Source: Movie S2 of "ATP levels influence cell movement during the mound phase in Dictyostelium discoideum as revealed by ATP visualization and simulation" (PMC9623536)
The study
The authors image living cells of the slime mold Dictyostelium discoideum after starvation, which starts multicellular development. They use fluorescent probes for intracellular ATP (DicMaLionR, red) and cAMP (flamindo2, green-emitting), track cells and run computer simulations.

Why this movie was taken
It belongs to the evaluation of the cell line carrying both probes (Ax2 background). It shows living cells expressing flamindo2 during the aggregation phase. Flamindo2 is a reciprocal probe: its fluorescence falls when cAMP rises. Single panel, one fluorescence channel, shown in false colour from dark blue through green to yellow, presumably low to high intensity (colour scale not stated). Starved cells were spread on agar and, for live imaging, filmed with a 10× objective. Scale bar 200 µm. No clock is printed; the paper gives 20 s between images for its other aggregation-phase imaging, but the interval here is not stated. It is also not stated whether non-fluorescent wild-type cells were mixed in. Some frames are repeats.

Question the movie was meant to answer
How does the flamindo2 signal behave in space and time across the cell population during the aggregation phase?

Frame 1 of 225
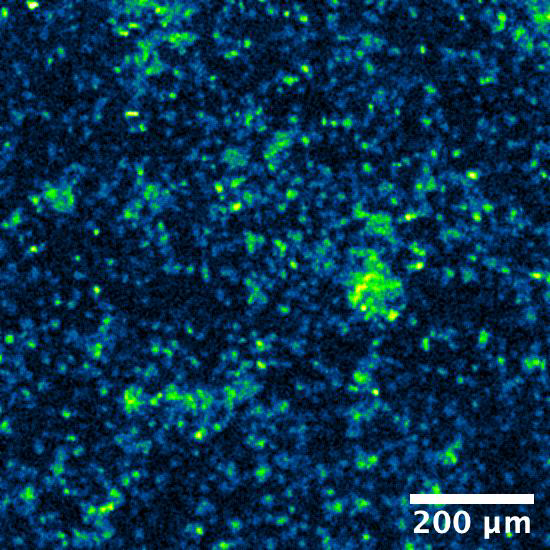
Starved Dictyostelium amoebae are giving up solitary life and beginning to gather, and flamindo2 in their cytosol reports the signal that coordinates them. From other work, a cell whose cAR1 receptors bind extracellular cAMP activates adenylyl cyclase A, makes cAMP and secretes most of it, exciting its neighbours. It then adapts, while phosphodiesterase clears the signal, so pulses recur every several minutes and travel outward as waves while cells crawl toward the source. Because flamindo2 dims as cAMP rises, a passing wave should appear as a moving band of dimmer cells; the movie tests whether the population does this in concert.

Here the population looks to be in early aggregation. Most cells are still scattered singly or in small groups, but some have collected into loose clusters, including a compact one nearly 100 µm across and an elongated, stream-like group about 200 µm long. These may be nascent aggregation centres or streams. Their stronger signal need not mean low cAMP, since piled-up cells put more probe in the light path, and the wide cell-to-cell differences probably reflect uneven expression as well. No wave can be identified from one time point; only changes within the same cells will separate cAMP from probe amount.

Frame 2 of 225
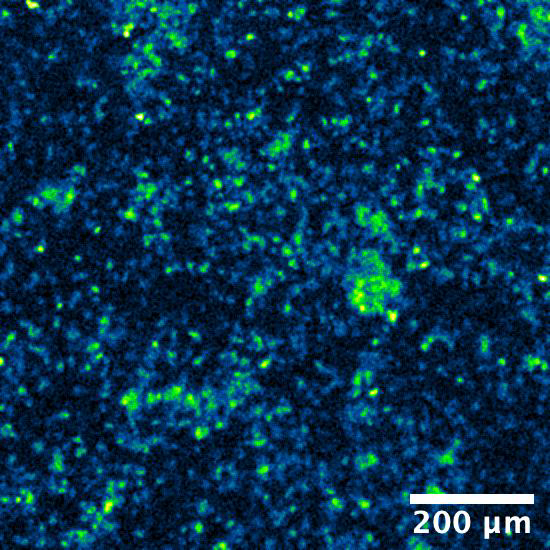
The amoebae are crawling individually while their groupings hold. The fastest bright cells lying apart from the clusters have shifted by roughly 10–15 µm, about a cell length, but most have moved only about 5 µm and some not at all. Their headings differ and cancel out, so this is cell motility rather than drift of the agar, and no common direction toward a centre shows yet. At the roughly 10 µm/min reported for aggregating Dictyostelium in other work, a typical step would take about half a minute, so these steps alone cannot fix the interval between images.

The compact cluster and the elongated group stay in place, which suggests cells within them are held by neighbours or by local signalling. Flamindo2 is slightly dimmer in the brightest part of the compact cluster. That could be a small cAMP rise, but cells rearranging or moving out of overlap would look the same, and one step cannot separate them. No coherent band of dimming crosses the population, so no cAMP wave is evident yet.

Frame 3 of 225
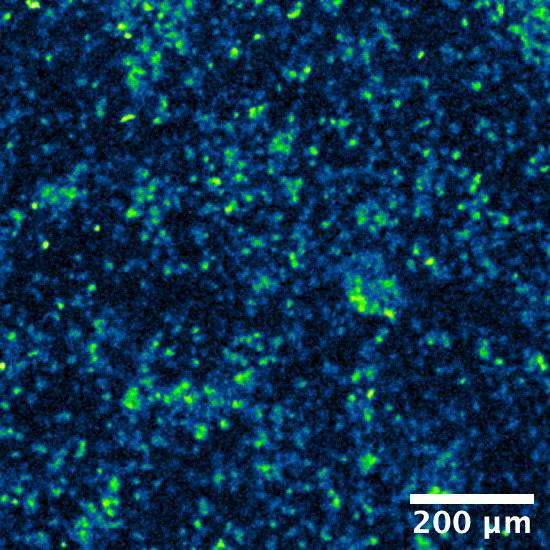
The compact cluster now shows the first plausible cAMP response: flamindo2 has dimmed sharply through its upper lobe and interior, while cells along its lower margin stay bright. The dimmed lobe keeps its outline as a faint patch, so its cells have probably not simply left. The smaller group just above it, on the side that dimmed most, has faded too. A rise in cytosolic cAMP shared between neighbouring cells would do this, with the lower margin not yet responding or holding cells with more probe. Cells spreading into a thinner layer would also dim the signal; recovery in place over the next frames would favour cAMP.

The change is local. The groups farther to the left and the elongated group keep their signal, so this is not uniform bleaching, and the response has not yet reached cells a few hundred micrometres away. No continuous wavefront can be traced. Scattered amoebae keep crawling, mostly by about 5 µm and at most 10–15 µm per step, still without a shared heading.

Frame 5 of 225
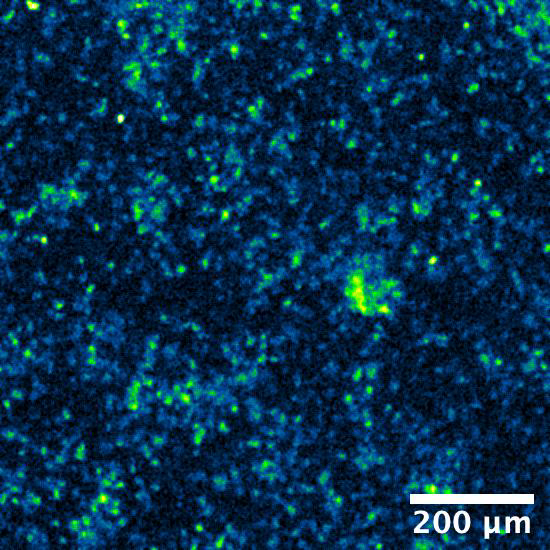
The compact cluster is now partly regaining its flamindo2 signal, as expected if cytosolic cAMP is falling after a pulse. Its left flank has brightened and the bright zone extends back up toward the dimmed lobe, while the right side has hardly recovered. The upper lobe is only slightly brighter, so the recovery in place that would favour cAMP is incomplete. Cells packing into that flank could also brighten it.

Outside the cluster the trend is the opposite: the small group just above it is still dim, scattered cells to its upper left have faded further, and the end of the elongated group nearest the cluster has begun to fade, although some scattered cells remain bright. Dimming around a recovering cluster would fit a cAMP pulse that has moved outward, with adaptation and cAMP loss at its source. However, individual cells also move and change shape, and no continuous front can be followed, so relay remains a guess. Several scattered amoebae look elongated, consistent with polarised crawling, but their axes do not point to the cluster.

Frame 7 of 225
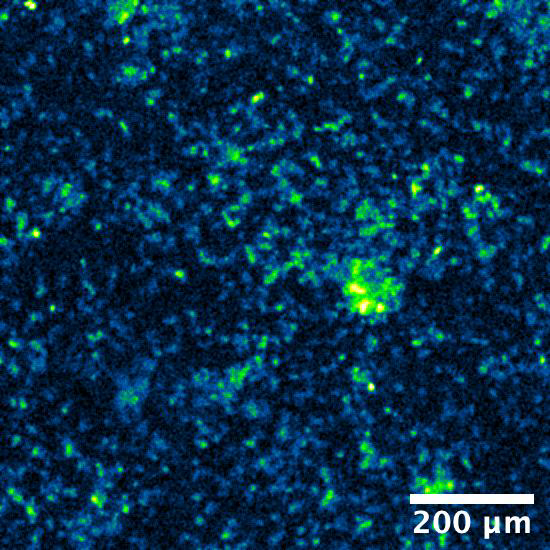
A cAMP pulse spreading outward from the compact cluster is now a stronger interpretation, because recovery and dimming are separating in space. Flamindo2 has returned through the cluster's upper lobe, completing the recovery in place that was missing before, so cAMP has probably fallen there. The small group just above and many cells on the upper-left side have brightened too, over roughly 100–200 µm.

Farther out, cells are dimming. The far left end and middle of the elongated group faded progressively while its end nearer the cluster brightened, and scattered cells and groups toward the left and lower left also weakened. Neighbours at different distances thus appear to be in different phases, as relay followed by adaptation would produce. Opposite changes also argue against bleaching.

The pattern is not a single clean ring. A group far to the upper left, nearly 600 µm from the cluster, dimmed and recovered in place before nearer cells on the left had even reached their minimum. A pulse relayed from the cluster should have arrived there later, so that group was probably driven by a separate source. Some amoebae are elongated, but convergence on the cluster is not yet clear.

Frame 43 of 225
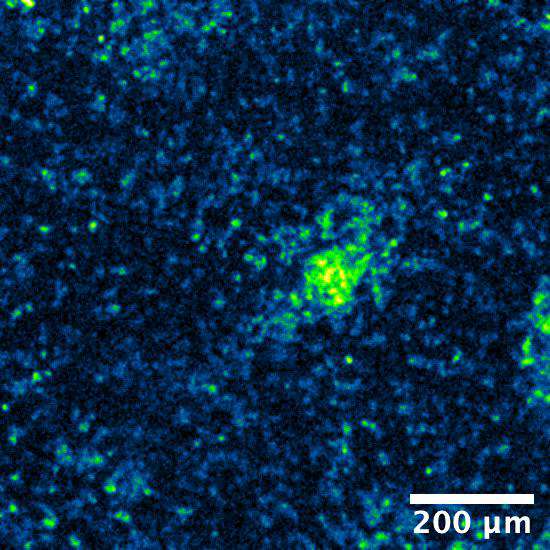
The compact cluster now acts as a signalling centre, sending out repeated cAMP pulses that surrounding cells relay. In the latest pulse, flamindo2 dimmed in the centre first. The centre then recovered while its flanking arms dimmed, and now those arms have brightened while cells farther out, including the lower-left groups, have faded. That centre-to-periphery order, faster than cells crawl, is hard to explain by rearrangement and supports relay. One round takes about eight to ten frames, or seven to eight distinct images because every fifth frame is a repeat; at the 5.6-minute period measured with flamindo2 in early aggregation (PMC6345914), that would mean very roughly 45 s per image.

The cluster won this role in competition. A dense group at the far upper left condensed meanwhile and around frame 25 dimmed slightly ahead of the cluster, but in the latest two pulses it follows. Cells near the lower right edge also dim early, and a dense group has appeared on that side, so another centre is probably active there.

The centre has shifted by about 65 µm while remaining around 100 µm wide. Cells now form loose arms on opposite sides of it, probably nascent streams produced by chemotaxis to each pulse. The centre's strong recovery argues against bleaching, although crowding still adds to its brightness.

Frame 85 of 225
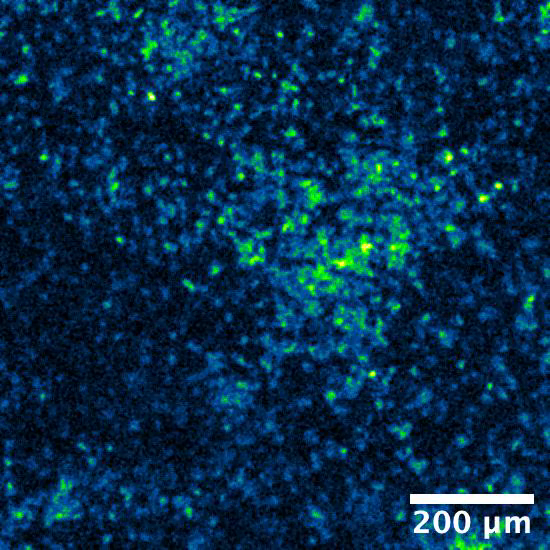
The amoebae still relay cAMP pulses, but the compact cluster no longer looks like their source. Its cells have loosened into a patch about 300 µm across that stays loose even when flamindo2 recovers, so high cAMP alone cannot explain the lost compactness. The dense group at the right edge has thinned, while another has gathered at the lower edge toward the right.

The cluster lost its lead in steps. Around frames 50–60 the lower-edge group dimmed before it, around frame 72 several places dimmed almost together, and in the latest pulse flamindo2 dims first on the right flank, then across the patch, then among cells to the lower left. Recovery follows in the same order, with the lower left still largely dim. The wave now crosses the patch from the right or upper right, covering several hundred micrometres in a few frames, far faster than cells crawl. The cluster was therefore only a temporary centre.

Probably another source outside the field now entrains these cells, since the lower-edge group too now dims after the patch. Redirected chemotaxis may have loosened the early cluster, though weak adhesion could contribute. Pulses still return about every nine to ten frames, and the strong recovery again argues against bleaching.

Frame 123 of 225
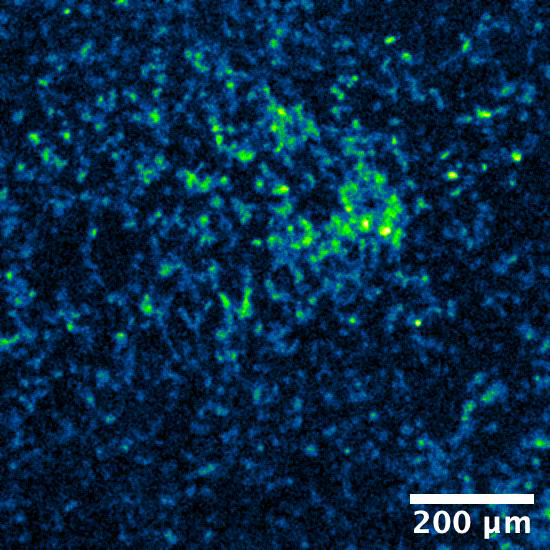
The amoebae have become a coherent relay field: each cAMP pulse now crosses the population as one broad band instead of from several competing places. Flamindo2 dims first along the upper part of the field, then through the dense group right of centre, and last among the lower cells. Recovery follows in the same order, so the lower field is still mostly dim. The band covers roughly 200 µm per frame and returns every six to seven frames, compared with nine or ten earlier, so relay has both become coherent and quickened.

The waves no longer come from the right; since about frames 88–100 they enter from above, perhaps slightly from the left. A new dominant centre or a rotating spiral outside the field could explain the switch: in other work, spirals fire more often than circular centres and override them (PMC10027319).

The loose patch has partly condensed into a group about 100 µm wide, lying nearer the incoming waves, with an arm trailing to its left. It dims after the cells above it, so it is following the wave, not pacing it. Below, some cells form thin chains lying roughly along the wave's path, probably incipient streams built by chemotaxis and head-to-tail contact.

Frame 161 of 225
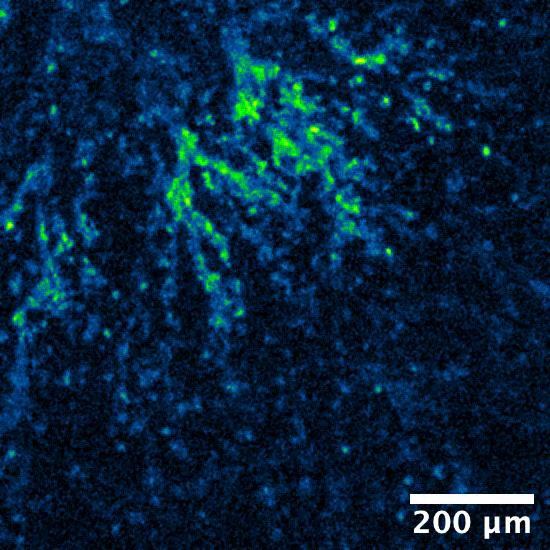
The amoebae have progressed from loose relay to streaming aggregation. The scattered chains and the group right of centre have given way to branching streams, hundreds of micrometres long, that join toward the top and upper left, where the cAMP waves enter. That geometry suggests repeated pulses have steered cells toward a source outside the field. In other work, streaming cells adhere and release cAMP from their rears, drawing followers in head to tail; that probably reinforces these branches.

Flamindo2 still dims from the upper left toward the lower right and recovers in the same order. The streams persist as faint threads through the dim phase, so they have not dispersed; cAMP has risen within them. Now the streams have recovered and the lower cells remain dim, while the extreme upper left is fading again with the next pulse. The cycle has shortened further, to about six frames or slightly less, so the field keeps quickening as it streams. The group right of centre was only a temporary gathering, apparently absorbed into these branches.

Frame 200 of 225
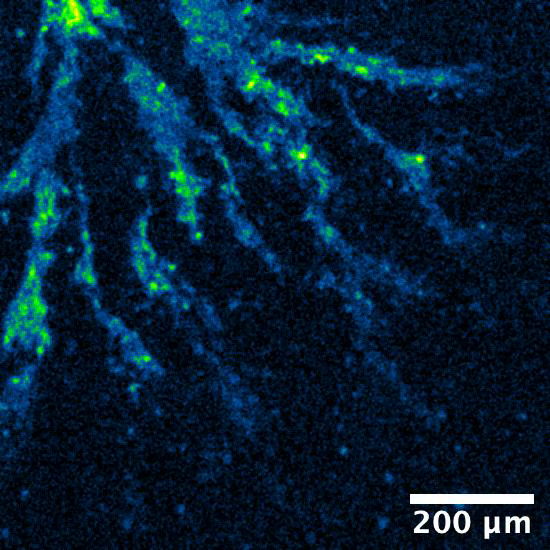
The amoebae have consolidated into dense streams, and relay now runs mainly along these multicellular paths. The thin branches have become cords up to roughly 50–100 µm wide that converge toward the top and upper left, while the spaces between them stay nearly empty through whole cAMP cycles. Their scattered cells have therefore mostly been recruited rather than dimmed by a pulse. Cell–cell adhesion and head-to-tail chemotaxis probably hold these cords together.

Within each stream, bands of flamindo2 dimming and recovery travel from the converging end toward the outer tip, opposite to the presumed inward migration. The apex is already bright again while the previous recovery band lies about 400–500 µm down the left stream. The cycle now takes just over five frames, and bands advance about 130–140 µm per frame, slower than the nearly 200 µm seen when waves first became field-wide. Faster pacing leaves cells less recovery time from adaptation, which probably slows the waves; flamindo2 work on other aggregates also found waves becoming more frequent, slower and thinner as cells gather (PMC10027319). The source itself remains outside the field.

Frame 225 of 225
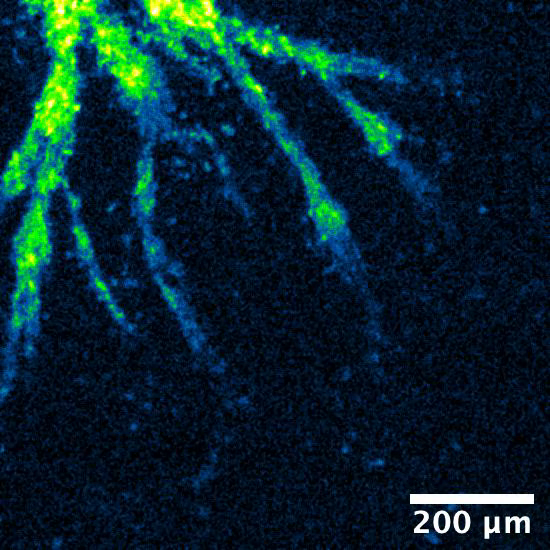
The amoebae are completing their collection into a few thick streams, but at the converging ends the regular cAMP rhythm has just missed a beat. Until about frame 218 flamindo2 recovery bands ran outward at roughly 100 µm per frame and returned every five frames, four of them distinct images. The inner 200 µm or so of the left stream and the converging mass beside it should have dimmed again around frame 223; instead they have stayed bright through the end, so no cAMP rise occurred there on time. Farther out, the bands already launched keep travelling toward the tips. The second stream is dimming on schedule below its base although the base itself stays bright, so the streams are no longer in step. The source may have paused, slowed or lost its hold on these cells; the movie ends too soon to tell a delay from a lasting stop.

Two streams bordering the wide central gap have each become more continuous, as formerly separate segments joined end to end. Several outer tips have withdrawn by roughly 50–100 µm toward the converging ends, which supports inward migration. A thin side branch between them has broken into scattered cells, so not every connection lasts. The bright inner ends probably reflect cells piling up as well as low cAMP. No mound forms in view; the source remains outside.

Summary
Starved Dictyostelium amoebae coordinate by relay: extracellular cAMP makes each cell produce and secrete more, then adapt while the signal is degraded (known from other work). Flamindo2 dims as cytosolic cAMP rises. Early on (frames 1–7), cells were scattered, and a pulse dimmed a compact cluster before cells farther out. Several sources then competed: a group at the upper left led slightly around frame 25, the cluster sent pulses outward by frame 43, and cells at the lower and right edges led around frames 50–60. The cluster loosened by frame 85, when waves crossed from the right. By frame 123 a coherent wave entered from above, and by frame 161 branching streams joined toward the top and upper left. By frames 200–225 these were thick cords with nearly empty ground between them, some tips withdrawing inward. Recovery bands ran outward, so signal and cells probably moved in opposite directions. Cycles shortened steadily from about nine or ten frames to about five. Every fifth frame is a repeat, so these are about 7.5 and 4.2 distinct images; the unstated interval prevents firm conversion to minutes. In the last frames the inner stream ends stayed bright when a pulse was due. The later source and any mound stayed outside the field.

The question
Flamindo2 fluctuates repeatedly across the population and becomes organised in space. Local dimming (frames 3–7) gives way to outward sequences from a cluster and rival sources (to about frame 72), then field-wide waves from the right (around frame 82) and from above (from about frame 100), and finally bands travelling along streams (frames 200–225). The pulses are superimposed on slower cell movement, and recovery after each dimming argues against bleaching. The movie answers this clearly for the qualitative pattern, but only partly for cAMP quantity: one channel cannot separate cAMP from cell density or expression, and the true period and wave speed in minutes remain unknown.

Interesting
First, the early cluster paced its neighbours (around frame 43), then lost compactness and followed outside waves (frames 85–123). A faster centre or spiral may have captured its territory, as spirals do in other work (PMC10027319); I am moderately confident. Wider-field imaging, with local caged-cAMP release to create competing centres, would test this.

Second, pulses became almost twice as frequent, while bands slowed from nearly 200 µm per image when waves became field-wide to about 100 at the end. Incomplete recovery from adaptation could cause the slowing, and the same pairing is reported elsewhere (PMC10027319). I am confident of the quickening and fairly confident of the late slowing. Timestamped imaging with imposed pulse intervals, and mutants altered in phosphodiesterase, would help.

Third, after frame 218 the inner stream ends missed at least one dimming while outer parts kept time. The source may have paused or slowed, or these cells may be leaving the oscillating state; the movie ends within about one cycle of the missed beat, so confidence in any cause is low. Longer imaging that includes the source would distinguish these. Swellings along the streams persist through dim phases, so they are probably accumulations of cells rather than part of each pulse.

